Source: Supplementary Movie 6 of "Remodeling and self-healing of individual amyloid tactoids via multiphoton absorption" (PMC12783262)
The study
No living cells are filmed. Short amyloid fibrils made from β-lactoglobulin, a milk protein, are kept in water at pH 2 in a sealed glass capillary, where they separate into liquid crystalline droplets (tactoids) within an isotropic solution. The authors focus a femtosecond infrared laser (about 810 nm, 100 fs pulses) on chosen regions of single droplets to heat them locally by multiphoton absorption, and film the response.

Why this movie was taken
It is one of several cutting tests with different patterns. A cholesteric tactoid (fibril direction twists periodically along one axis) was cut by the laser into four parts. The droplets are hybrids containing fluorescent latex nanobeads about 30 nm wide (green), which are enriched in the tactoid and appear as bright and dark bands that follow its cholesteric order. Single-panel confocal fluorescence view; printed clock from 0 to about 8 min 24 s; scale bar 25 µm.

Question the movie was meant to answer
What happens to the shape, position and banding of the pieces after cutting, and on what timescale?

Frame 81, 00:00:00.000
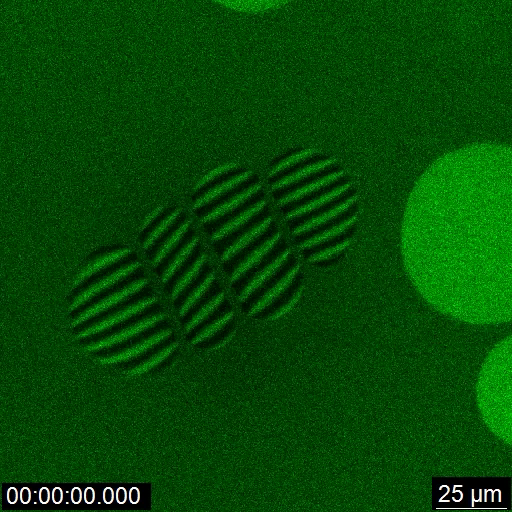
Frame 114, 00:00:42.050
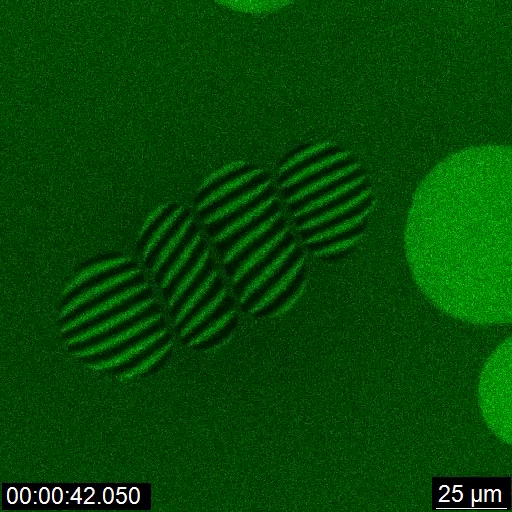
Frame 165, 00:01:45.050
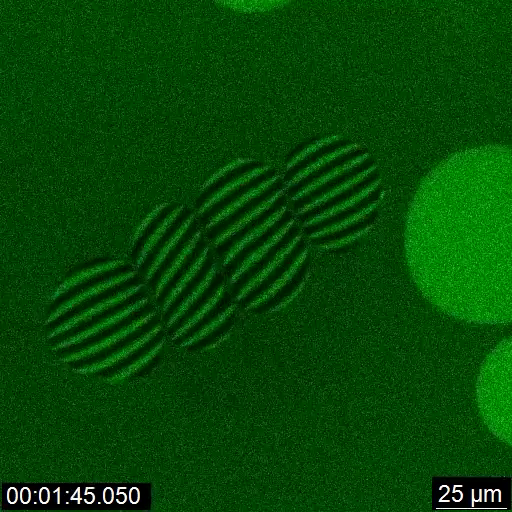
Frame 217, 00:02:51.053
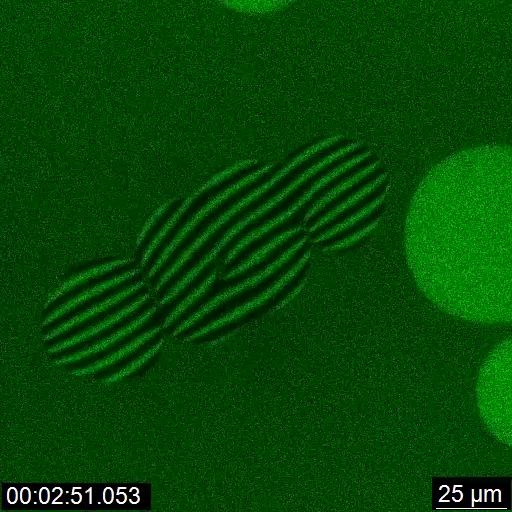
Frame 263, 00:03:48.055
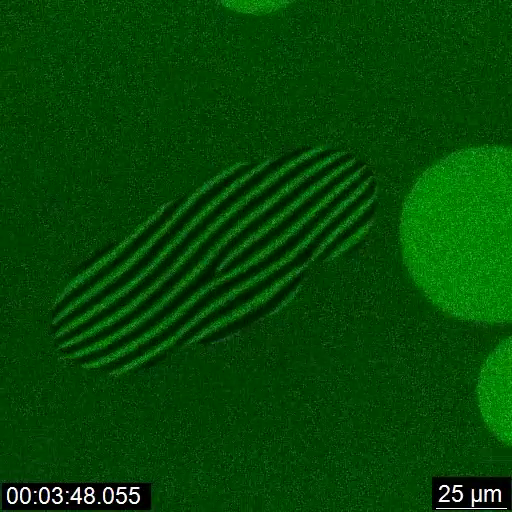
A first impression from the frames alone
The healed droplet ends clearly shorter than the row of pieces from which it began. Seen: by the notes' measurements the row is about 112 µm at clock zero, peaks near 135 µm, and the fused droplet is just over 90 µm and still shortening at the end. The initial gaps (three of about 3 µm) account for only part of the difference of about 20 µm. Inference: the starting tactoid was either more elongated than its relaxed shape and held there by layers, anchoring or the capillary wall, or it had already spread before the clock began. If it was held, cutting may have acted as mechanical annealing, letting the droplet find a more compact shape.

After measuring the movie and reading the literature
Cut droplet returns to roughly its pre-cut length
The healed droplet is shorter than the row of pieces filmed at clock zero because that row was already longer than the uncut droplet; the authors' own pre-cut picture shows a droplet about as long as the healed one, so this movie gives no sign that cutting made it more compact.

Not tested, first: the movie has no depth data, no uncut control and no pre-cut frame, and it stops while the droplet is still shortening. Cause and mechanism below are therefore inference.

The first reader saw correctly that the healed droplet is shorter than the row at clock zero. The longest extent is 111 µm at clock zero, 134 µm at about two and a half minutes and 88-89 µm at the end. This survives changes of threshold, and the neighbouring droplet keeps its size to about 3%, an approximate check because it runs off the frame.

The question is what the starting point means. The reader offered two readings: an uncut droplet held too long and annealed by cutting, or a row that had already spread. The paper's Supplementary Fig. 18 shows this droplet uncut, at the same magnification as judged from the neighbour. Read by eye twice at different zooms, and corrected against matched panels, it is about 89 +/- 3 µm long, aspect 1.41-1.43. The healed droplet ends at that length and is no more compact in-plane. The second reading is supported and annealing is not, for this one droplet.

Gaps of 9-15 µm and 2-4 µm of spreading during the 7-10 s switch from laser to imaging explain much of the extra 22 µm, leaving 3-11 µm unexplained. A likely mechanism is that the slabs round up outward, then the fused body retracts and thickens in depth; this would account for the 28% loss of in-plane area, but lost material is not excluded.

In the siblings, length rises then falls in 3 of 3 cross-band cuts counting this one, but the end is shorter than the clock-zero row in only 2 of 3. Movie 5 goes 85.3, 93.5, 65.4 µm, in line with Supplementary Fig. 19, which marks the original at 69.7 µm. Movie 8 ends level with its clock-zero length. Cutting along the bands gives no rise.

Results against a simple return: movie 5 ends 3-6% below its original length, and the single cut ends about 12% above it. The end lengths thus scatter around the original in both directions, without a consistent shift to compactness.

The source paper plots this behaviour for two sibling cuts, states that 2R returns to its original value, and shows the pre-cut image here. Exponential retraction of stretched amyloid tactoids is known (PMC9120485). The finding is real but ordinary. What is left is the unplotted length curve of this droplet, and whether it would undershoot with longer filming. The scale bars of Supplementary Fig. 18 and the movie disagree by about 1.8 fold.

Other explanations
1. Uncut droplet over-elongated and held, annealed by cutting to a more compact shape: about 4%. Against here: pre-cut length about 89 µm and aspect 1.41-1.43, against 88-89 µm and aspect 1.5-1.56 at the end. For: this droplet is still shortening, and movie 5 ends 3-6% below its original 2R. Against overall: Supp. Fig. 21 ends longer than the original.
2. Lost material (ablation, dissolution) as main cause: about 4%; possible as a minor part. For: area falls 28% from its peak and is about 7% below the eye-read pre-cut ellipse. Against: 7% is within the reading error. Volume was not measured, so this is not excluded.
3. Focus or tilt change as main cause: about 2%. Against: the neighbour keeps its size to about 3% and the same rise and fall occurs in movies 5 and 8.
4. Slight undershoot of the original length after the film ends: not excluded; extrapolated asymptote 216 px against about 253 px.
The turn of some 41-44 degrees between the pre-cut panel and clock zero looks like a rotated image field: the neighbour's bearing turns with the droplet, and movie 8 shows such a jump on film.

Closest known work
PMC12783262 (source, opened): plots the same stretch and return with the pre-cut length marked, for three pieces and for one cut; the four-piece case is shown as images only. Left as new: only the length curve of this droplet and that it was still shortening at the end. PMC9120485 (opened, passages): flow-stretched amyloid tactoids, cholesteric ones included, shorten by a single exponential to equilibrium; same relaxation, no cutting. PMC7591495 (opened, passages): tactoids stretch in extensional flow and recover, with break-up and coalescence; no laser. A search for cut and re-fused cholesteric droplets returned only the source paper as directly relevant.

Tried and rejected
First segmentations of movie 5 failed (checks early frames, 34); a background-fitted version worked and matches Supp. Fig. 19. My first spreading rate of about 0.4 µm/s was too high; it is 0.24-0.37. Display scale and duplicated frames checked: each image is repeated for 2-3 movie frames, harmless here. Neighbour fit limited by frame edge. Extrapolated final length not relied on. Real droplet turning between the pre-cut panel and clock zero rejected.

